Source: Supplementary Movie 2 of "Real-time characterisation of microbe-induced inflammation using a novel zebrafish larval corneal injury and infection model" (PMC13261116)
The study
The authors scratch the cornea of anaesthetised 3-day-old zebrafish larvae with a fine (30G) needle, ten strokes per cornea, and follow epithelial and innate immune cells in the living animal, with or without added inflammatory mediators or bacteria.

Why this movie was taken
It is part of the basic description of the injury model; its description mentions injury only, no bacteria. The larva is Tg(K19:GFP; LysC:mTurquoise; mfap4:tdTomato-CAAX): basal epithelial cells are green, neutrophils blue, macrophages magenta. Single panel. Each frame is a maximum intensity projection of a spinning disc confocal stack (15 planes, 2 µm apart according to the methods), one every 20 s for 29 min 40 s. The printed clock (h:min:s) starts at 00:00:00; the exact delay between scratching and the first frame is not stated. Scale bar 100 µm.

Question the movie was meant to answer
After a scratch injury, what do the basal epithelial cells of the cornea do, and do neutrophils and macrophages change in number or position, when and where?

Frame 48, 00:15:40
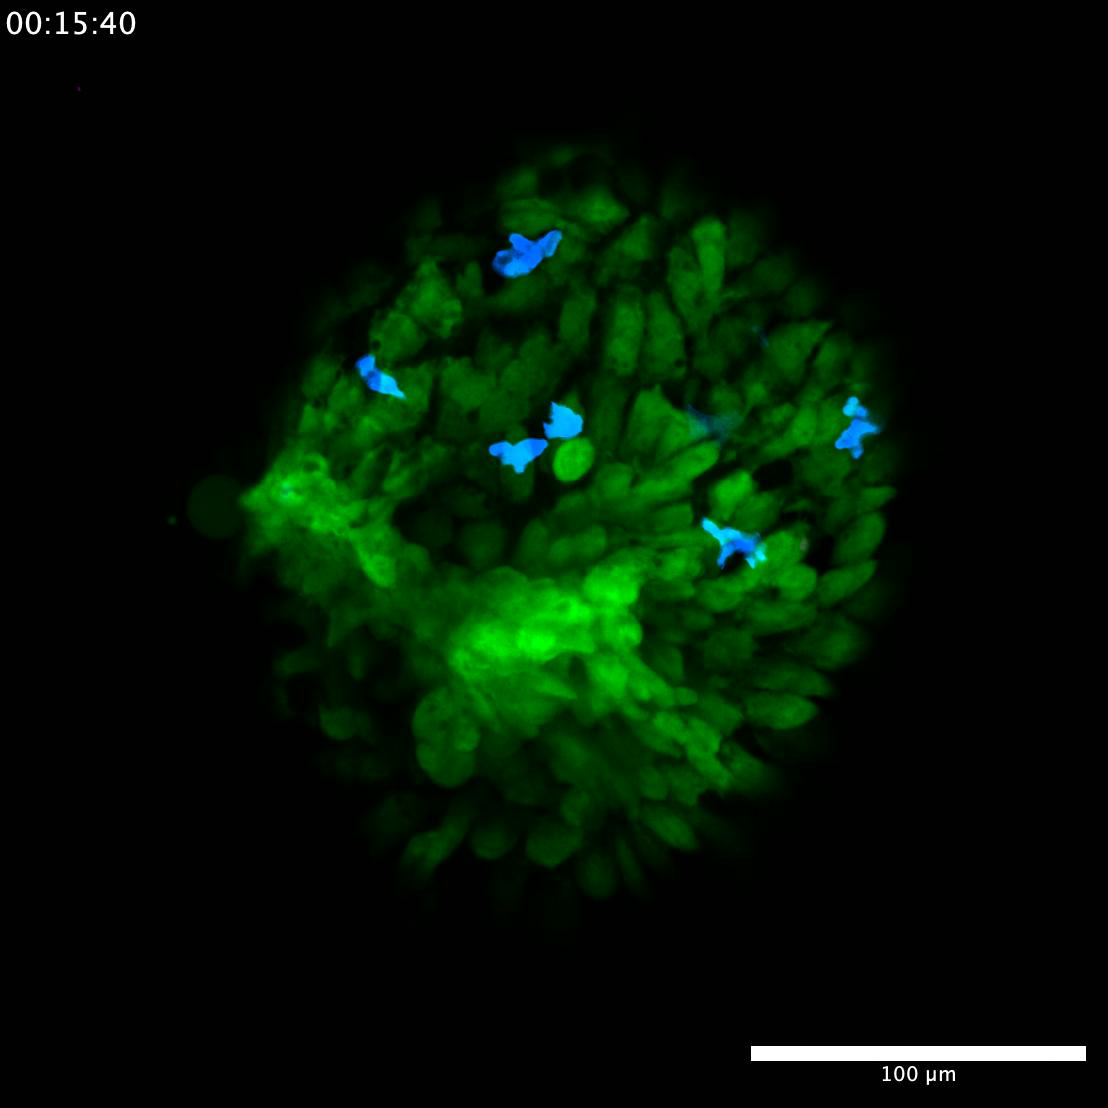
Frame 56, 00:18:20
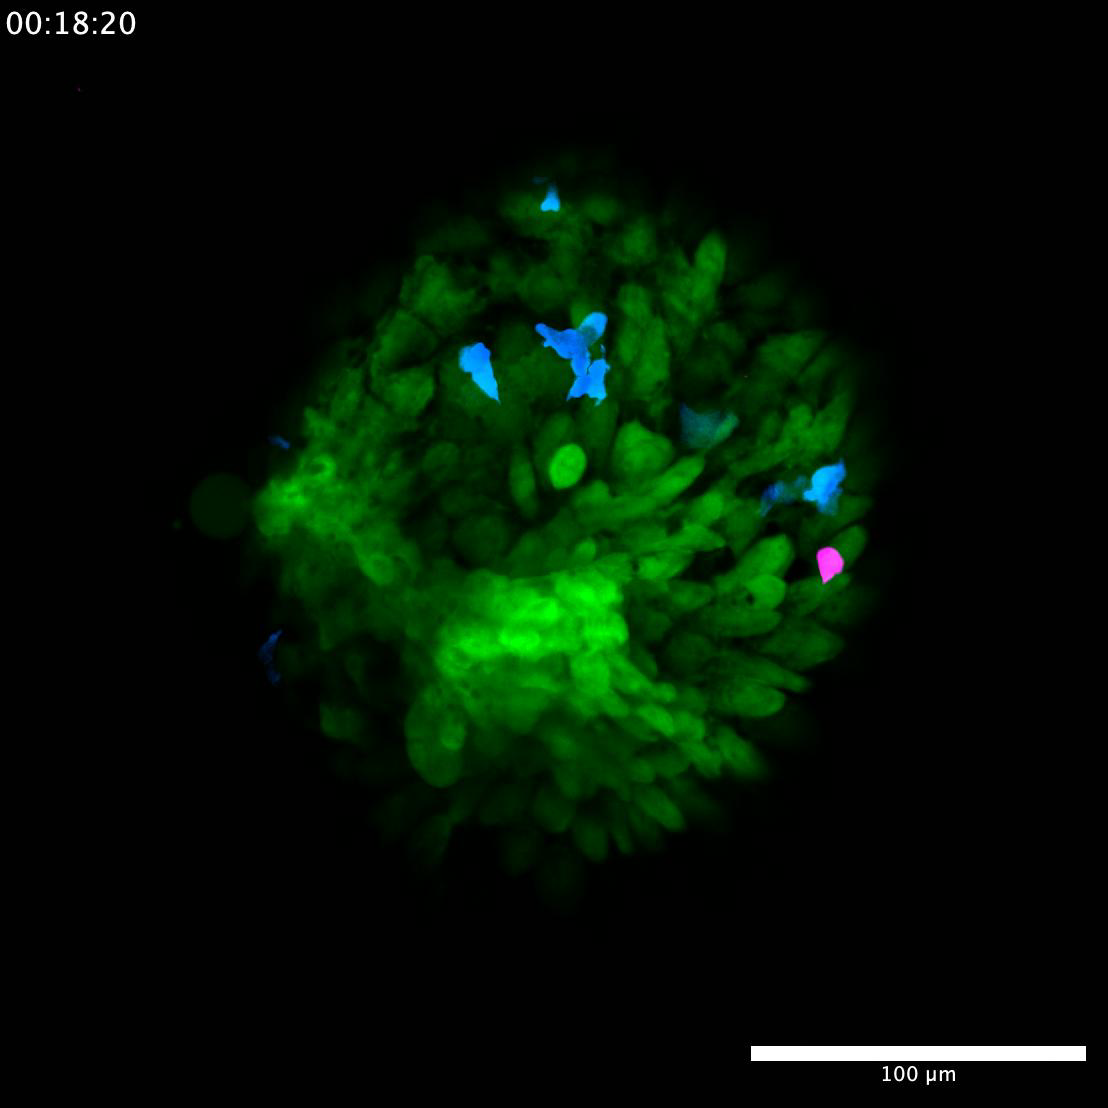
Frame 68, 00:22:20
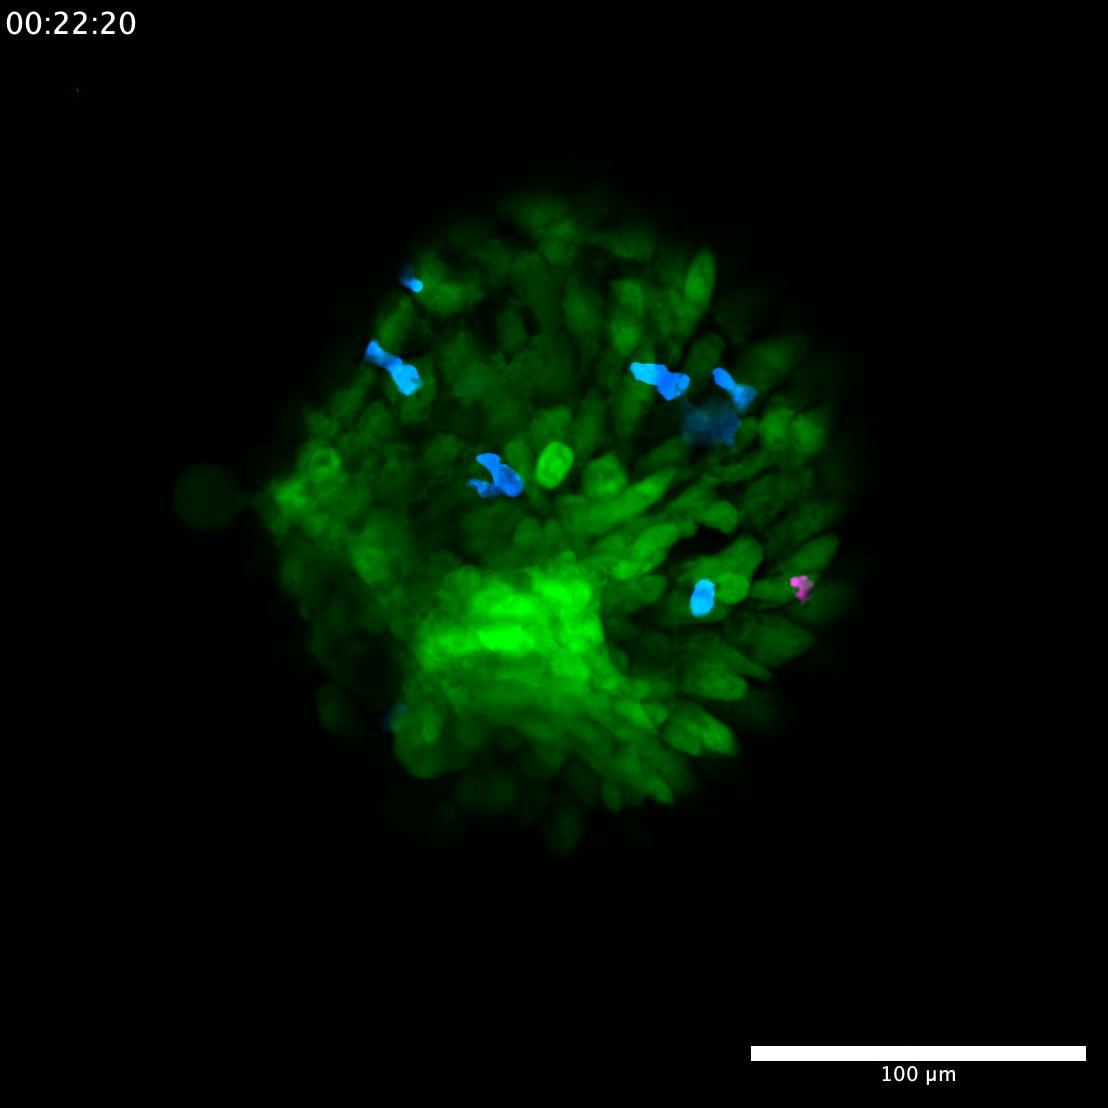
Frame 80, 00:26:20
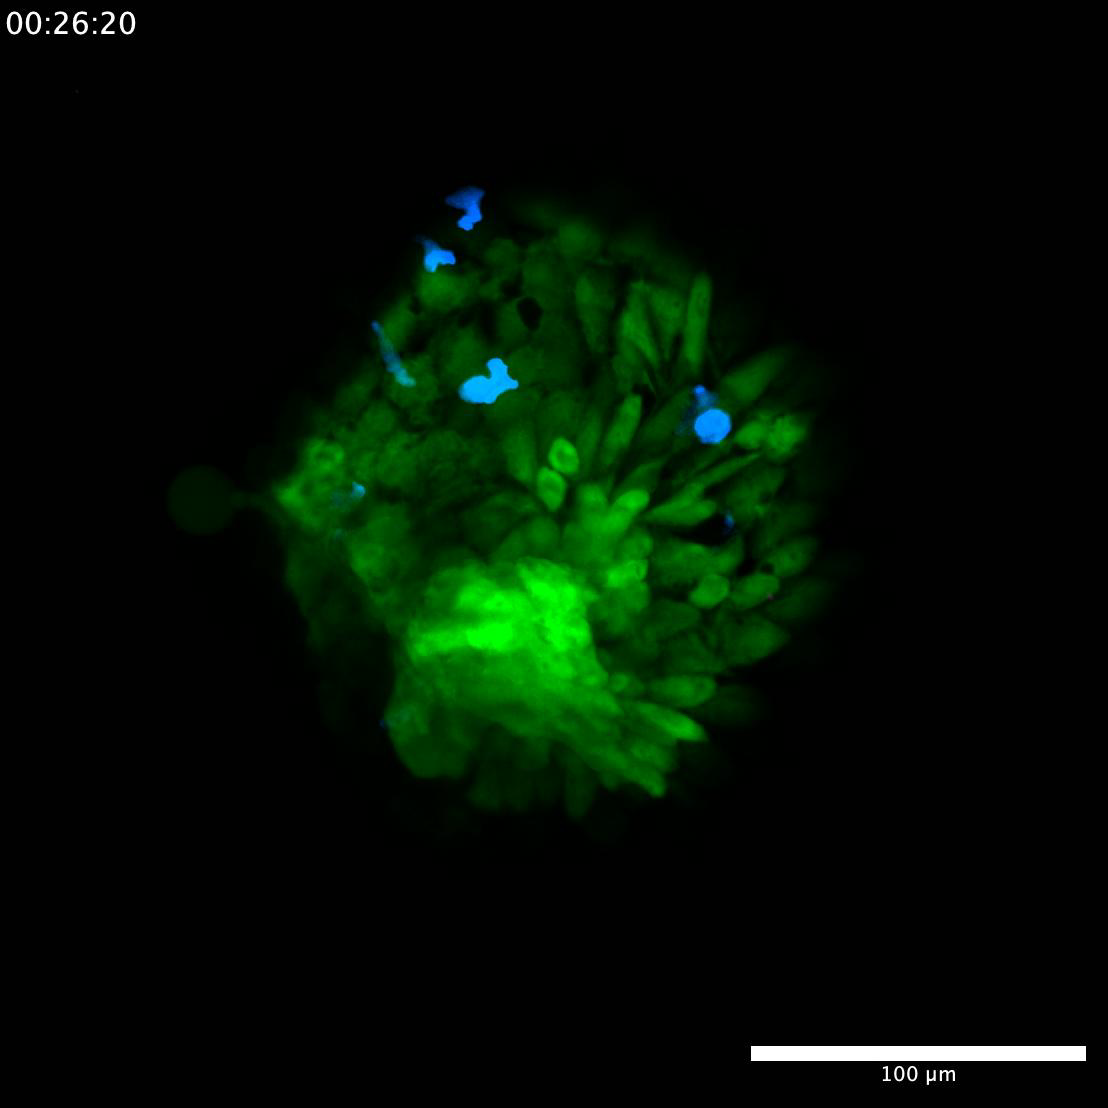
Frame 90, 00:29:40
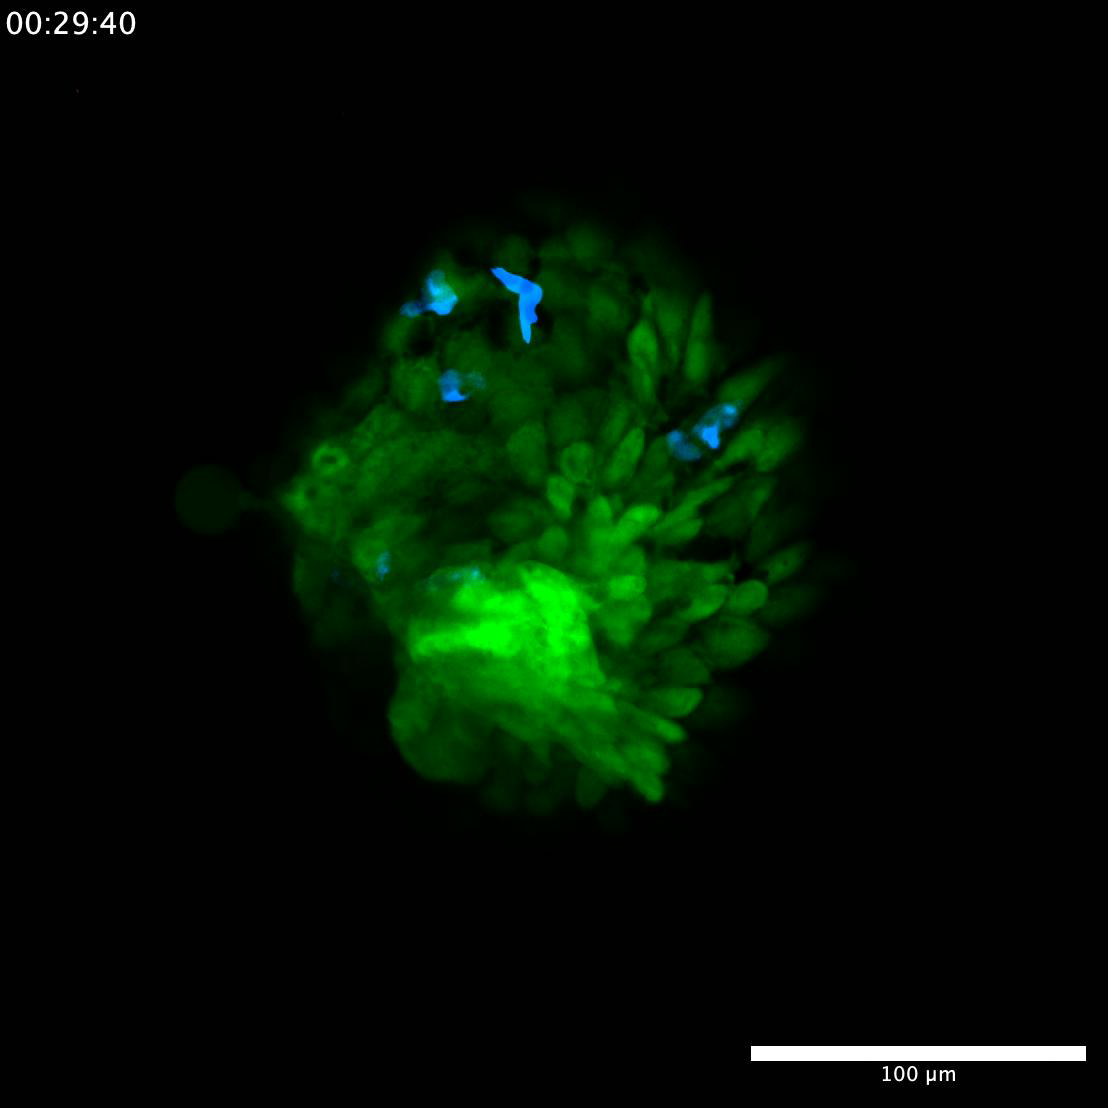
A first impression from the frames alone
A stationary LysC patch becomes or is replaced by a bright ball, is joined by neutrophils, then turns ragged: possible micro-swarm, efferocytosis or neutrophil death. Seen: a bright body appears at the patch edge at 22:40, and a large bright LysC cell occupies the site by 23:40-24:20. It rounds into a ball with a second cell pressed to it (25:20-26:20), then becomes uneven and ragged (27:00-27:40) as another LysC body approaches from the gap, forming a group that later dims. Known: in zebrafish, dying neutrophils can initiate swarms, and neutrophils and macrophages can take up debris. Inference: this is the only lasting neutrophil-neutrophil gathering in the clip, and it lies away from the seam. A pioneer-cell death or uptake event would explain where small clusters start. Overlap in depth is the main alternative.

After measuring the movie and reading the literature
Glowing patch vanishes as white blood cell crosses
In one scratched fish cornea, a faint blue patch that had brightened in place for over twenty minutes vanished within about 80 seconds as a white blood cell crossed it, rounded into a ball, was met by two others and turned ragged, but whether the cell ate the patch is untested and most other such contacts did not remove a patch.

What would settle this cannot be tested here: the movie is flattened, blue is clipped, and there is no death dye. The cause of what follows is therefore open.

The first reader's sequence is present, in one event in one larva. The most informative part was missed: the dim patch disappears. It holds one place from the first minute and brightens for 23 minutes, from about 1 to 29 grey levels, where the green basal layer has become dim. A neutrophil works along its upper and right rim. As that cell shrinks from view, a bright body emerges on the lower rim, joined to it by a brighter band. The body crosses the site, and the share of the footprint still dim falls from 0.78 to 0.03 between frames 69 and 73; by frame 77 a third is uncovered and dark. Green neighbours do not change.

The bright cell becomes a nearly circular, almost still ball 11 um across. A second neutrophil presses on it and fades. The ball dims, shows a dark centre and lobes, and a third cell joins.

Enclosure and partial uptake of a damaged remnant fits the timing best (about 40%), but passage at another depth is nearly as likely (35%), and a flat cell pulling itself in is possible (15%). A pioneer-death swarm is weakest (10%): two visitors, minutes long, no visible release.

Counts narrow the claim. An earlier neutrophil covered up to 0.28 of this same patch without removing it. In Movie 4's uninfected half, three of three measured dim sites brightened for about an hour and later declined; none of 11 contact episodes gave an abrupt loss. So abrupt removal is 1 of 13 episodes. The three longest contacts there did end with dimmer patches, one falling from 48 to 7.5, but all were already in decline. A second patch in Movie 2 faded over eight minutes with no bright cell centre within 24 um. Patches can thus go without neutrophils, only more slowly.

The blue itself is unexplained. Some patches start near zero when imaging starts and blue is excited at 405 nm, but others are visible in frame 1, so illumination is not a full account.

The paper does not describe the event and leaves neutrophil fate open. Isles et al. describe a neutrophil that stops, rounds and seeds a swarm; Poplimont et al. show slowing on contact with necrotic tissue. What is left as new is one fast patch loss under a neutrophil. The original z-stacks of frames 63-90 could test contact and depth at once.

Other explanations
(1) Overlap in depth, about 35%: B passes at another level and the patch leaves the stack or is pushed out. FOR: flattened images; visible cornea shrinks steadily; B disappears and reappears, A fades; another patch faded without contact. AGAINST: no green step at f69-75; the patch was brightening through the same drift; loss timed to contact. (2) The patch is itself a flat, dim living cell that pulls in and rounds or merges optically with B, about 15%. FOR: turns from cornered to round in f68-70 and clears from the left. AGAINST: no travel for 23 min, no macrophage signal. (3) Pioneer-type neutrophil death with a micro-swarm, about 10%. FOR: round still cell, then ragged, three cells in all. AGAINST: two visitors only, minutes long, no release seen. Late raggedness alone could be a live cell spreading or overlap. What makes patches blue is separate and unknown: illumination at 405 nm, autofluorescence or LysC signal. The main patch and three Movie 4 sites start near zero when imaging starts, but other Movie 2 dim sites are already visible in frame 1 (means 21-46), so illumination does not explain all of them.

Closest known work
Nearest: PMC8298094 (Isles 2021, passages opened): in zebrafish tail wounds a pioneer neutrophil stops, rounds, becomes a swarm centre and releases chromatin; transient clusters in 14% of larvae, persistent in 50%. Same: a round, still cell met by others. Differs: cornea, two visitors, a pre-existing patch that vanishes, no growing swarm, no visible release. PMC7372224 (Poplimont 2020, passages opened): neutrophils slow abruptly with a calcium flux on touching necrotic tissue or other fluxing neutrophils. Same: stopping on contact with possibly damaged material. Differs: no calcium or death marker. Abstracts only, not opened: PMC6962235 (necrotic debris uptake by macrophages and neutrophils), PMC1716176 (neutrophil cannibalism in lung), PMC11696981 (liver debris). Left as new: one rapid patch loss beneath a neutrophil in a larval cornea, cause unknown.

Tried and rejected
Focus step: rejected (green constant f69-77). Repeated frames: none (smallest difference 0.67). Patch only hidden by the ball: rejected (a third uncovered and dark). Bleaching: does not fit loss in 80 s after brightening. Blue total as a transfer test: abandoned, clipped. Contact always removes a patch: rejected, 1 of 13 episodes abrupt. Patches vanish only after contact: rejected, one Movie 2 patch faded over about 8 min with no neutrophil close. All patches begin with imaging: rejected, several are visible in frame 1. Movie 4 as a repeat: site 1 29.6 to 15.7, site 2 29.3 to 15.8, site 3 48.4 to 7.5 across long contacts of many minutes, all during a general decline; not a clean repeat. Infected half of Movie 4 too crowded to score.

